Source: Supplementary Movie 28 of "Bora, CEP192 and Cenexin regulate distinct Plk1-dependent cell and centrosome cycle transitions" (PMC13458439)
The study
The authors ask how the kinase Plk1 is controlled at different steps of the human cell and centrosome cycles. They deplete or inhibit its proposed co-activators, or Aurora-A, the kinase that phosphorylates Plk1, and time cell-cycle phases in living cells.

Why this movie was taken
It belongs to the Aurora-A siRNA set and, from the movie order, is most likely the G2-phase recording (its own description was not available). The cells are hTERT-RPE1, non-transformed human cells, with endogenously tagged mRuby-PCNA; SiR-tubulin labels microtubules and SPY505-DNA labels DNA. The colours are not stated but appear to be PCNA red, microtubules green and DNA blue. PCNA is the phase marker: punctate in the nucleus in S phase, more uniform and bright in G2, and diffuse or largely excluded from condensed chromosomes in mitosis. Single panel; one image every 10 min; the printed clock, read as hours:minutes, runs from 00:00 to 15:10. Scale bar 5 µm, as in the sibling movies.

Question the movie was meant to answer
How does a cell treated with Aurora-A siRNA progress through this part of the cell cycle, and how long does it take?

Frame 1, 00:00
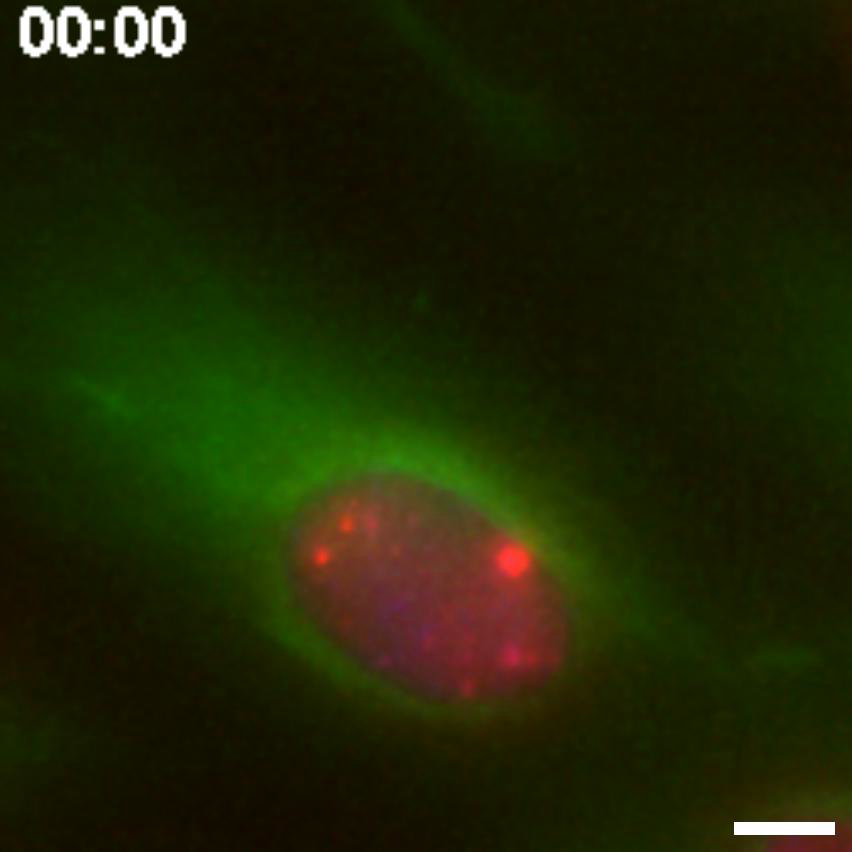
This RPE1 cell is probably finishing DNA replication. PCNA, the sliding clamp that tethers DNA polymerases, is concentrated in one large focus near the nuclear edge and a few smaller ones, over an otherwise diffuse nuclear pool. In other work on human cells, few, large foci mark late S phase, when clustered heterochromatin is copied, whereas early S gives many fine ones. The DNA lies in a smooth oval nucleus without condensed chromosomes, and microtubules fill the elongated cytoplasm, densest along one side of the nucleus, with no spindle. The cell is therefore in interphase.

When the last foci disperse, the clamps will have been unloaded and G2 begins. Normally, Aurora-A with its cofactor Bora then phosphorylates Plk1 on its activation loop. Active Plk1 promotes Cdc25 and opposes Wee1, helping cyclin B–Cdk1 switch on and drive mitotic entry; Aurora-A and Plk1 also mature the centrosomes and build the spindle. Losing Aurora-A should weaken this activation, so the cell might linger in G2, unless residual Aurora-A or another route to Plk1 or Cdk1 suffices. The interval from loss of foci to chromosome condensation tests this. The frame cannot show how much Aurora-A remains.

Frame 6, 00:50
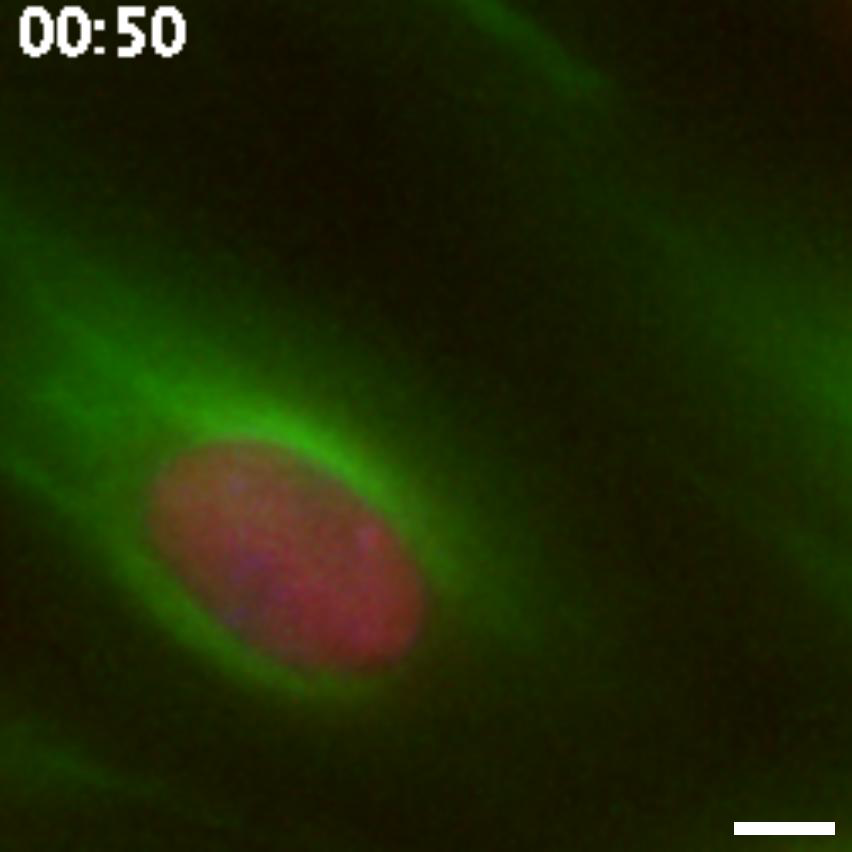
The cell is completing DNA replication and crossing from S phase into G2. The small PCNA foci mostly faded within 20 min, while the largest shrank steadily and leaves only a faint trace at 00:50, so its heterochromatin cluster probably finished last. As forks terminate, clamps are unloaded from DNA, in human cells mainly by the ATAD5 complex, and rejoin the mobile nuclear pool. The now more even PCNA fits this; bleaching should also have dimmed that pool, and the nuclear outline stays sharp, arguing against focus drift.

The G2 clock can therefore start at about 00:40–00:50. In other human cells, ongoing replication restrains Cdk1 and Plk1 through ATR–Chk1 signalling, and its end lets both activities rise. That rise is where reduced Aurora-A should begin to matter, but nothing here reports kinase activity. The DNA remains uncondensed and microtubules keep their interphase arrangement around the nucleus, so mitotic entry has not begun.

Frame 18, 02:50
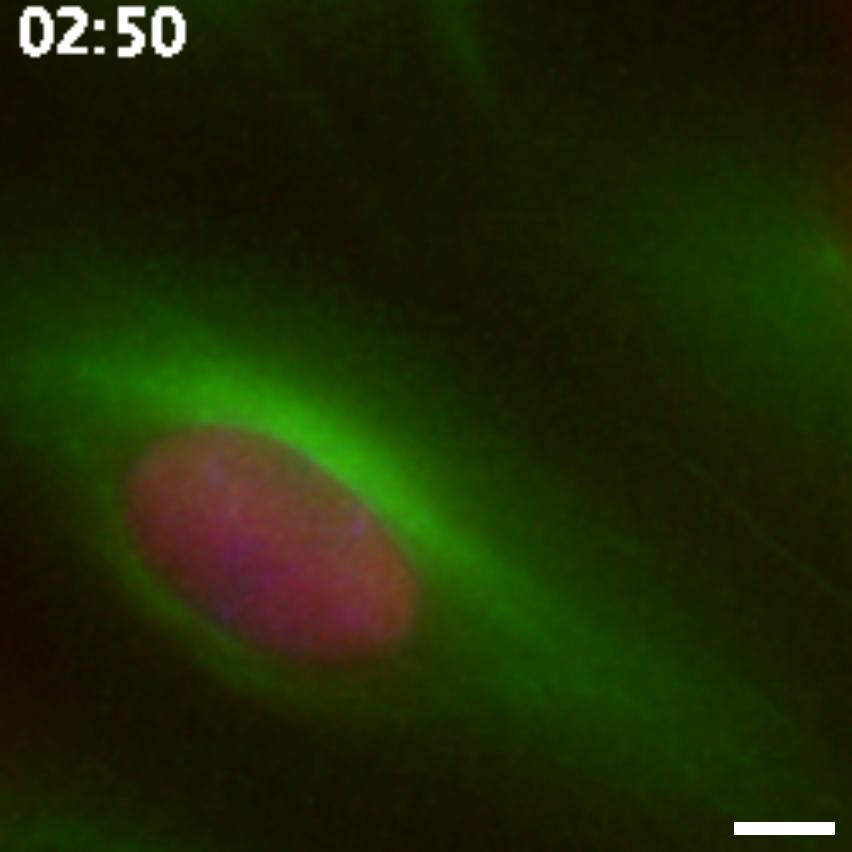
The cell is now in G2, with no sign of mitotic entry. The last trace of PCNA, near the nuclear edge, lingers until about 01:10; by 01:30 the DNA dye dominates at that spot, and PCNA stays diffuse afterwards. This fits clamp unloading from a compact heterochromatin cluster that remains DNA-dense after being copied. G2 is therefore better timed from about 01:10–01:30 than from 00:40–00:50.

About 1.5 h later, the other small DNA-dense spots persist without chromosome condensation, and the smooth nucleus still retains PCNA, so its envelope is probably intact. Cyclin B–Cdk1 has evidently not reached mitotic levels. Unperturbed RPE1 cells often spend several hours in G2, so this wait alone does not show an effect of Aurora-A loss.

Microtubules remain dense beside the nucleus and extend further into the opposite arm of the cell, probably as it spreads or migrates. No paired asters are resolved, so centrosome separation cannot be judged.

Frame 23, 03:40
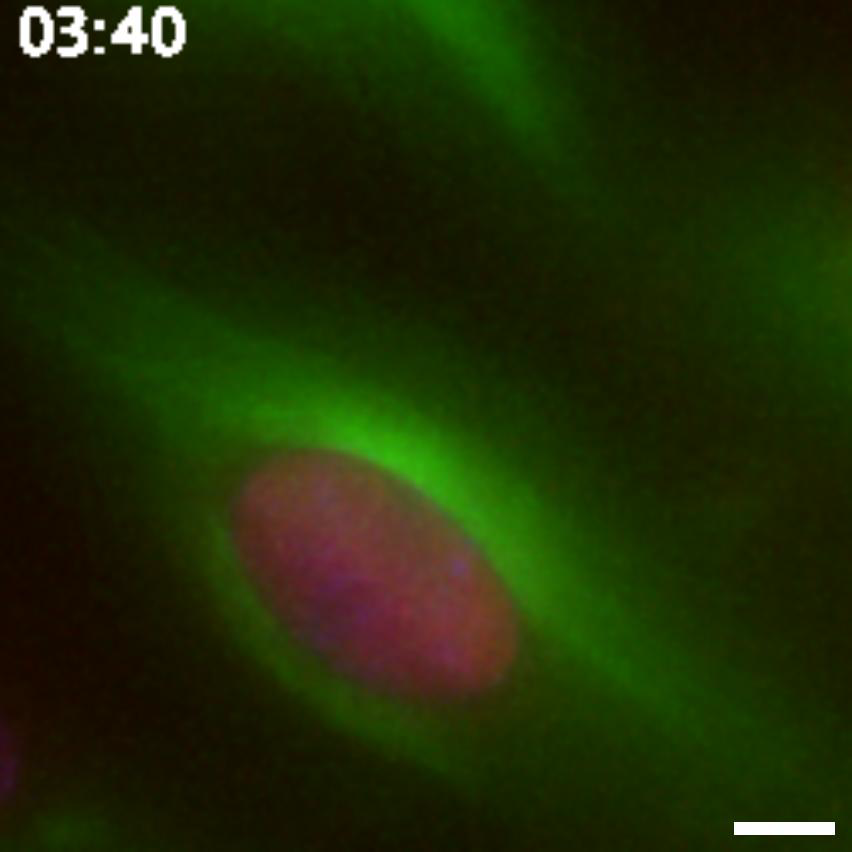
The cell is still in G2, now about 2 h 10 min to 2 h 30 min after the last PCNA trace disappeared. PCNA remains diffuse within an oval nucleus of nearly unchanged size. The same small DNA-dense spots persist without spreading into the threads expected of prophase chromosomes, so they are probably stable heterochromatin. The cell also stays elongated, with no sign of the rounding that normally accompanies mitotic entry. Cyclin B–Cdk1 is probably still held below its mitotic threshold, but this wait is too short to attribute to Aurora-A loss.

The nucleus moves steadily by about 5 µm, roughly along the cell's long axis, and its dense microtubule band travels with it while the array behind it becomes fainter. This fits slow migration, with microtubules and motors keeping the nucleus positioned as the cell advances. Neighbouring cells shift in a similar direction, so stage drift may contribute. Two separated asters are still not resolved.

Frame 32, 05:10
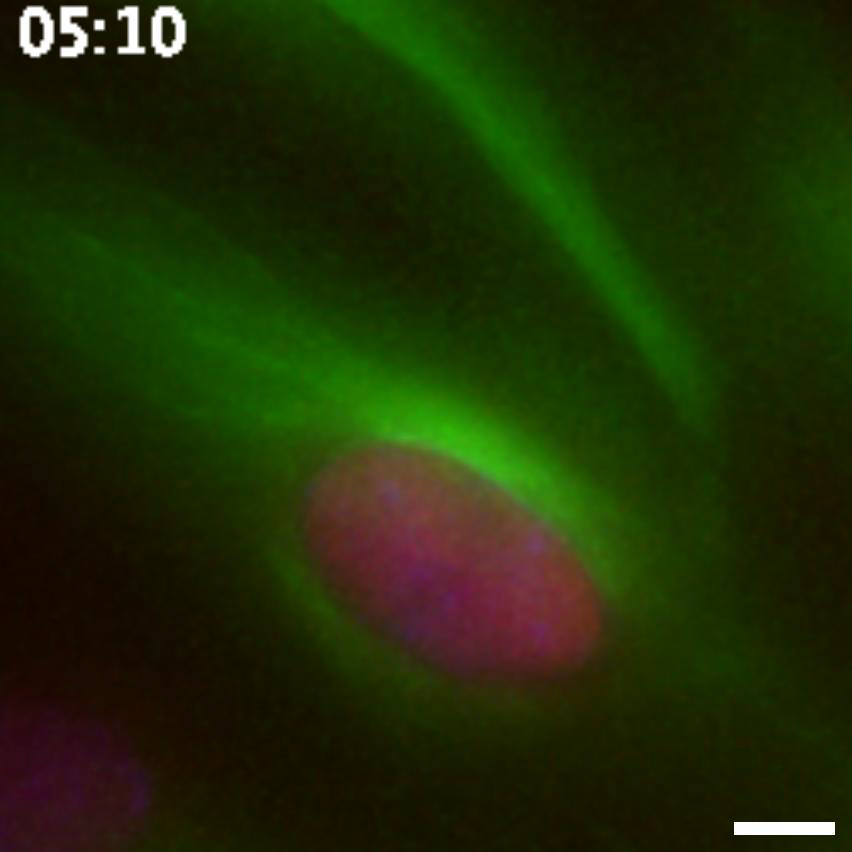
The cell remains in G2, about 3 h 40 min to 4 h after its last PCNA trace. PCNA is still diffuse inside a sharply bounded nucleus, and the same few DNA-dense spots persist without the spreading threads of prophase. Cyclin B–Cdk1 has therefore not driven visible mitotic entry. In other work, unperturbed RPE1 cells commonly spend roughly this long in G2, so the wait is only now becoming informative. A delay from weak Plk1 activation is possible, but one cell without its control cannot establish it.

The cytoskeleton is still in interphase mode. The microtubule array lengthens along one arm, fades in the opposite arm and stays dense beside the nucleus, which shifts another 4 µm or so and slows. The cell is probably repolarising. A neighbour's process and another nucleus advance by different distances, so drift alone cannot explain the movement. Cell rounding and separated asters are still absent.

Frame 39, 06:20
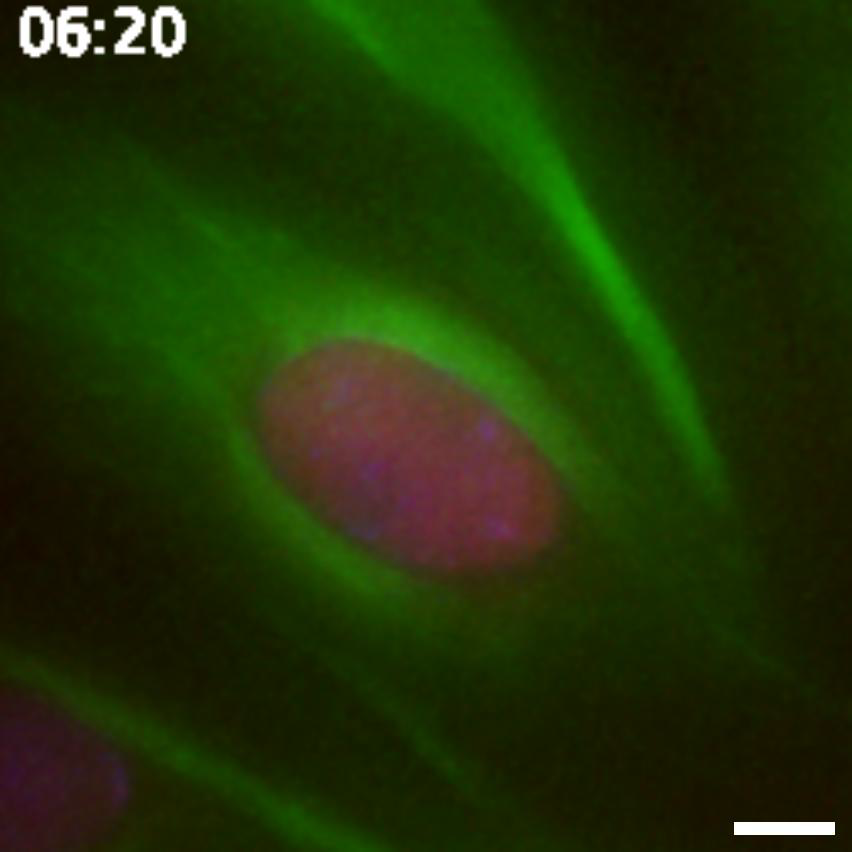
The cell is still in G2, now about 4 h 50 min to 5 h 10 min after its last PCNA trace. In other work, many unperturbed RPE1 cells divide by about this time, so a delay is becoming more plausible, though G2 length varies and no control is shown. PCNA stays diffuse inside a sharply bounded nucleus, and the same DNA-dense spots persist without prophase threads. No S-phase foci return either, so the cell is waiting rather than resuming visible replication. Probably, too little active Plk1 leaves Cdk1 inhibited, but a DNA-damage checkpoint would look the same here.

The nucleus moves another 5–6 µm toward the microtubule-rich arm, while a neighbouring nucleus shifts only about 1 µm and another cell's process extends the opposite way, which supports active migration. The dense microtubule band weakens as the array on the nucleus's other side strengthens. This surrounds the nucleus more evenly, but no paired asters or cell rounding appear, so it is probably interphase remodelling.

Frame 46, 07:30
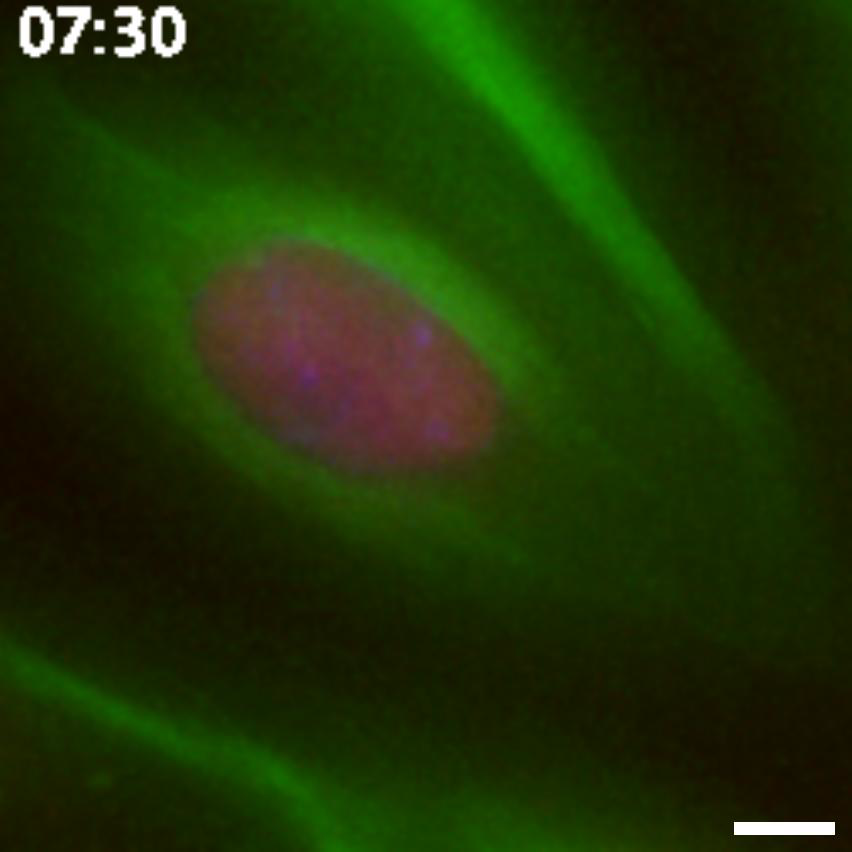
The cell is still held in G2, now about 6 h to 6 h 20 min after its last PCNA trace. That is long for RPE1 cells in other work, so the wait increasingly fits delayed mitotic entry after Aurora-A siRNA, although this remains one cell without its control. PCNA stays diffuse and confined to a smooth nucleus of unchanged size, and the DNA-dense spots move with it as fixed landmarks rather than spreading into prophase threads. Cyclin B–Cdk1 has therefore not committed the cell to mitosis.

The cell keeps remodelling as an interphase cell. Its nucleus moves about 6 µm, mostly by 07:10, then slows. A neighbouring nucleus also leaves but in a different direction, so drift alone is unlikely. The cell's thin process on the far side from this movement is lost from view, probably by retraction, and the array in the leading arm fades. Microtubules still cup the nucleus without paired asters or cell rounding, so these shape changes probably reflect migration rather than preparation for division.

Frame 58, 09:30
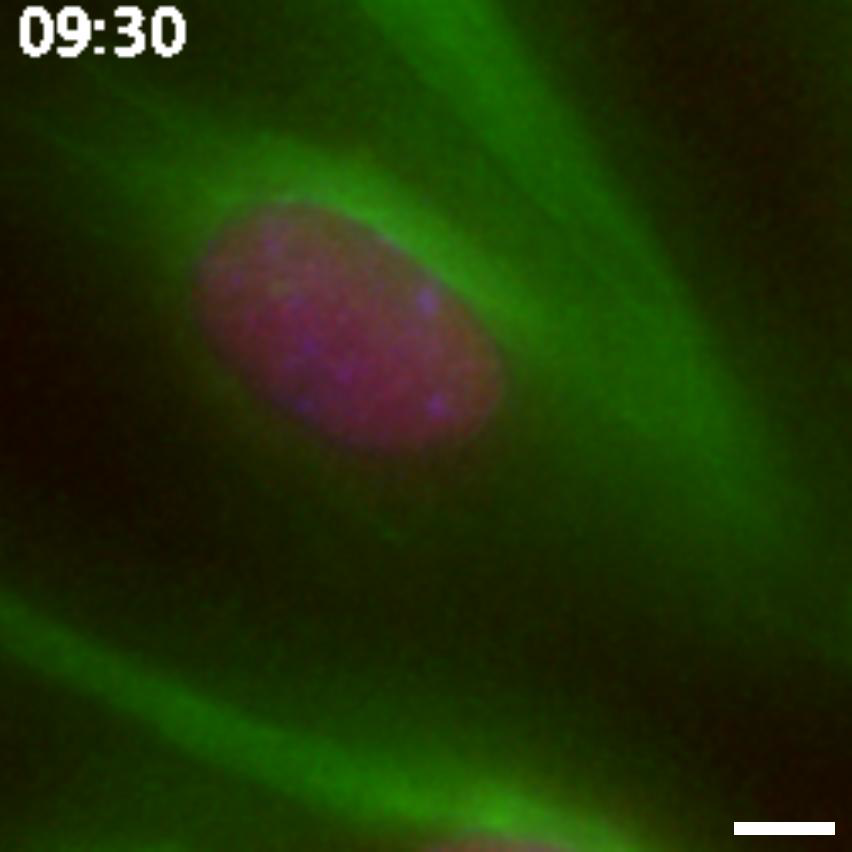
The cell still has not entered mitosis, about 8 h to 8 h 20 min after its last PCNA trace, well beyond the usual RPE1 G2 in other work. This strengthens the case for a delay after Aurora-A siRNA. PCNA remains diffuse inside a sharply bounded nucleus, and the same DNA-dense spots keep their relative positions without spreading into prophase threads. Cyclin B–Cdk1 probably remains below threshold because Plk1 activation is weak. An alternative is p53–p21-driven exit from G2, which these markers would not readily distinguish from a slow G2.

The cell also nearly stops translocating: its nucleus shifts only about 1.5 µm, mostly by 08:10. Microtubules concentrate along one nuclear flank and thin on the other, while the array past that flank strengthens. The cell is probably repolarising, although a neighbour's broadening process may overlap that region. It neither rounds nor shows paired asters, so the cytoskeleton remains in interphase.

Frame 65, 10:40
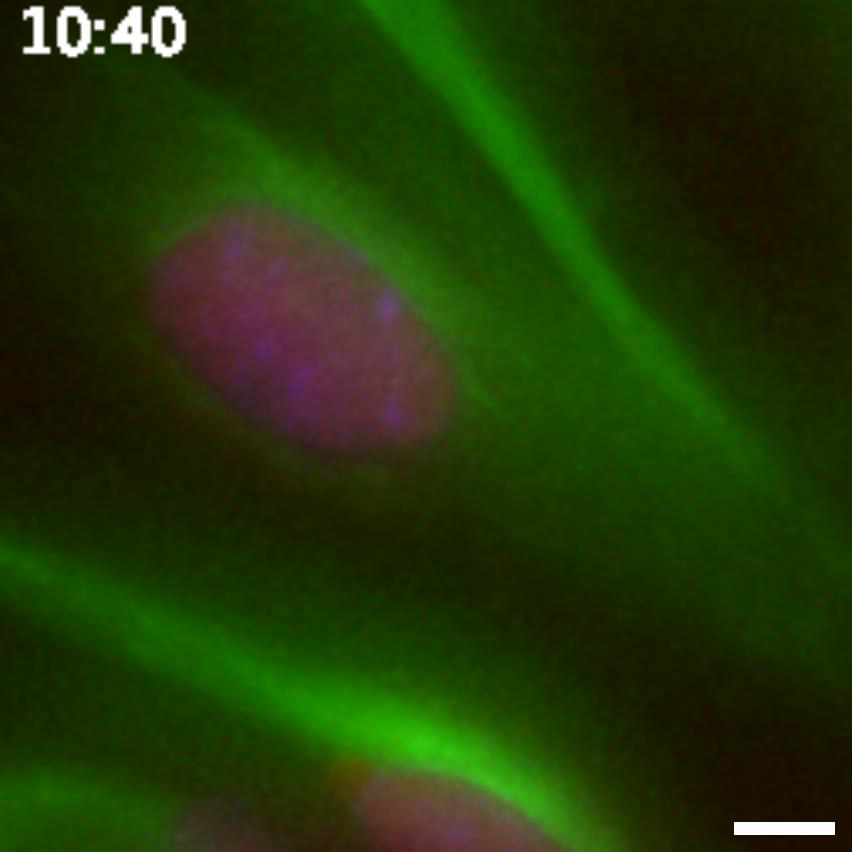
The cell is still not entering mitosis, now about 9 h 10 min to 9 h 30 min after its last PCNA trace, so the case for a prolonged G2 after Aurora-A siRNA grows stronger. PCNA remains diffuse in a smooth nucleus of unchanged size, and the DNA-dense spots keep their pattern without prophase threads. The nuclear envelope is therefore probably intact and Cdk1 activity below its mitotic threshold. Slow Plk1 activation and checkpoint exit from G2 both still fit.

The nucleus shifts only about 2 µm, mainly between 10:00 and 10:30, while its microtubule cap persists but dims. A neighbouring nucleus moves in a similar direction, so drift may contribute. The adjacent neighbour's process narrows into a compact microtubule bundle and separates from this cell, leaving a weaker array beside it. Overlap therefore probably produced much of the strengthening seen at 09:30, and the repolarisation I inferred there is less certain. No rounding or paired asters appear.

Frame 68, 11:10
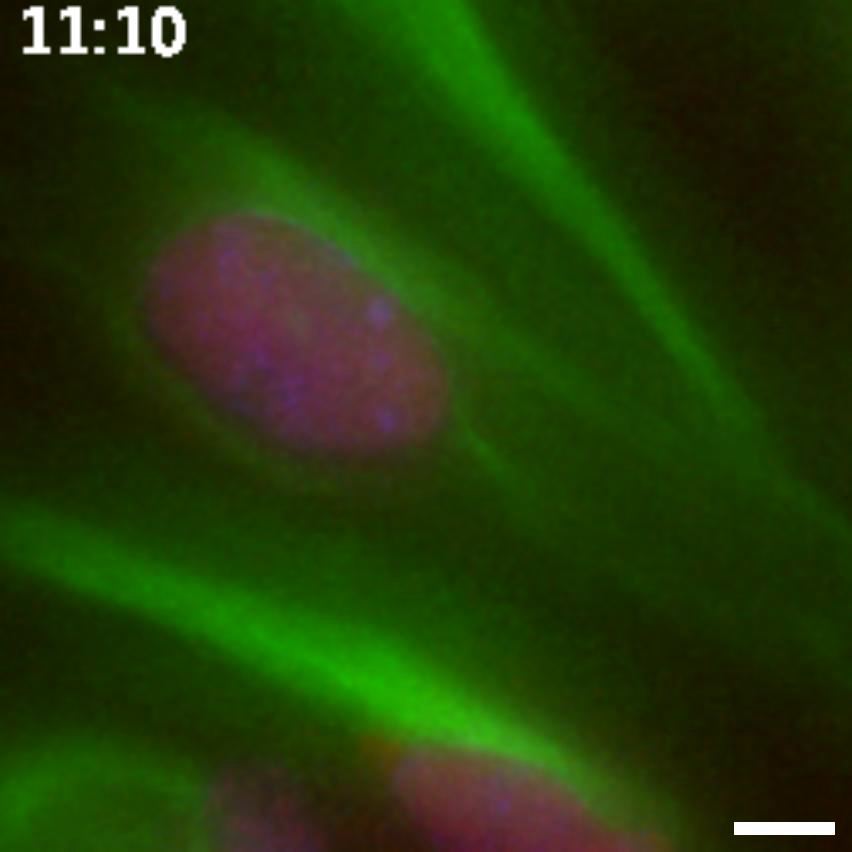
The cell is still not entering mitosis, now about 9 h 40 min to 10 h after its last PCNA trace. PCNA stays diffuse within a smooth, sharply bounded nucleus, and the DNA-dense spots keep their pattern without spreading into prophase threads, so Cdk1 activity probably remains below its mitotic threshold. PCNA also shows no return of replication foci. Persistence of this state fits weak Plk1 activation after Aurora-A siRNA, but still cannot separate a slow G2 from checkpoint exit.

The cell has almost stopped translocating: its nucleus shifts only about 0.5 µm, while a neighbouring nucleus moves about 2 µm, so the neighbour is probably migrating independently. Microtubules remain densest along the same nuclear flank, and from 11:00 a few fine bundles become clearer, running from that flank and the adjacent nuclear tip along the cell's long axis. Modest bundling or a small focus change could explain this. Without paired asters or rounding, it is an interphase arrangement, not spindle assembly.

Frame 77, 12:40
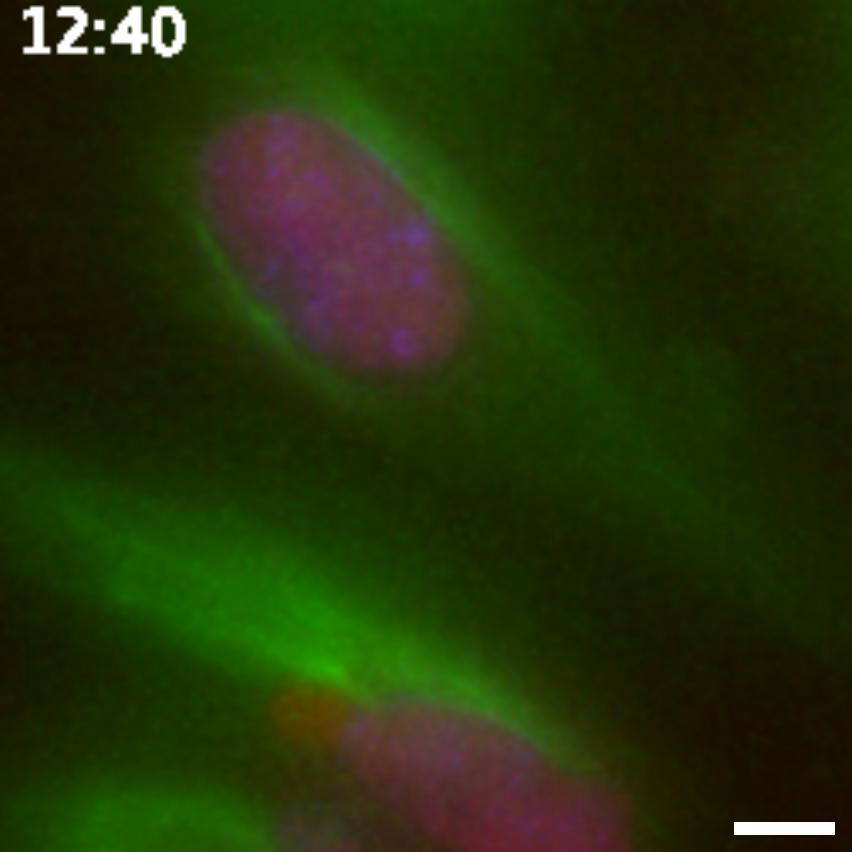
The cell is still not entering mitosis, now about 11 h 10 min to 11 h 30 min after its last PCNA trace, so the delay lengthens further. PCNA stays diffuse inside a smooth, sharply bounded nucleus, and the DNA-dense spots keep their pattern without prophase threads. Weak Plk1 activation after Aurora-A siRNA still fits, but so does p53–p21 exit, which becomes harder to dismiss as the cell persists in this state.

The cell resumes translocating, mainly after 11:40. Its nucleus moves about 5 µm and turns by roughly 10°, carrying its heterochromatin spots together, so the whole nucleus is probably rotated by microtubule motors and actin. From about 12:10 its profile also begins to shrink, by about 5%, perhaps because it flattens less. The fine bundles at the nuclear tip fade by 11:40, and by 12:40 a thin bundle is clear along the opposite flank, so microtubules now border both sides. A small, faint microtubule focus lies over the nucleus in most frames and shifts slowly across it; it may be the centrosome, but no partner is clear. The very bright tubulin speck near the nucleus at 12:10 lasts one frame and is probably debris. The adjacent neighbour's process is lost from view, probably through retraction or migration, and the cell does not round.

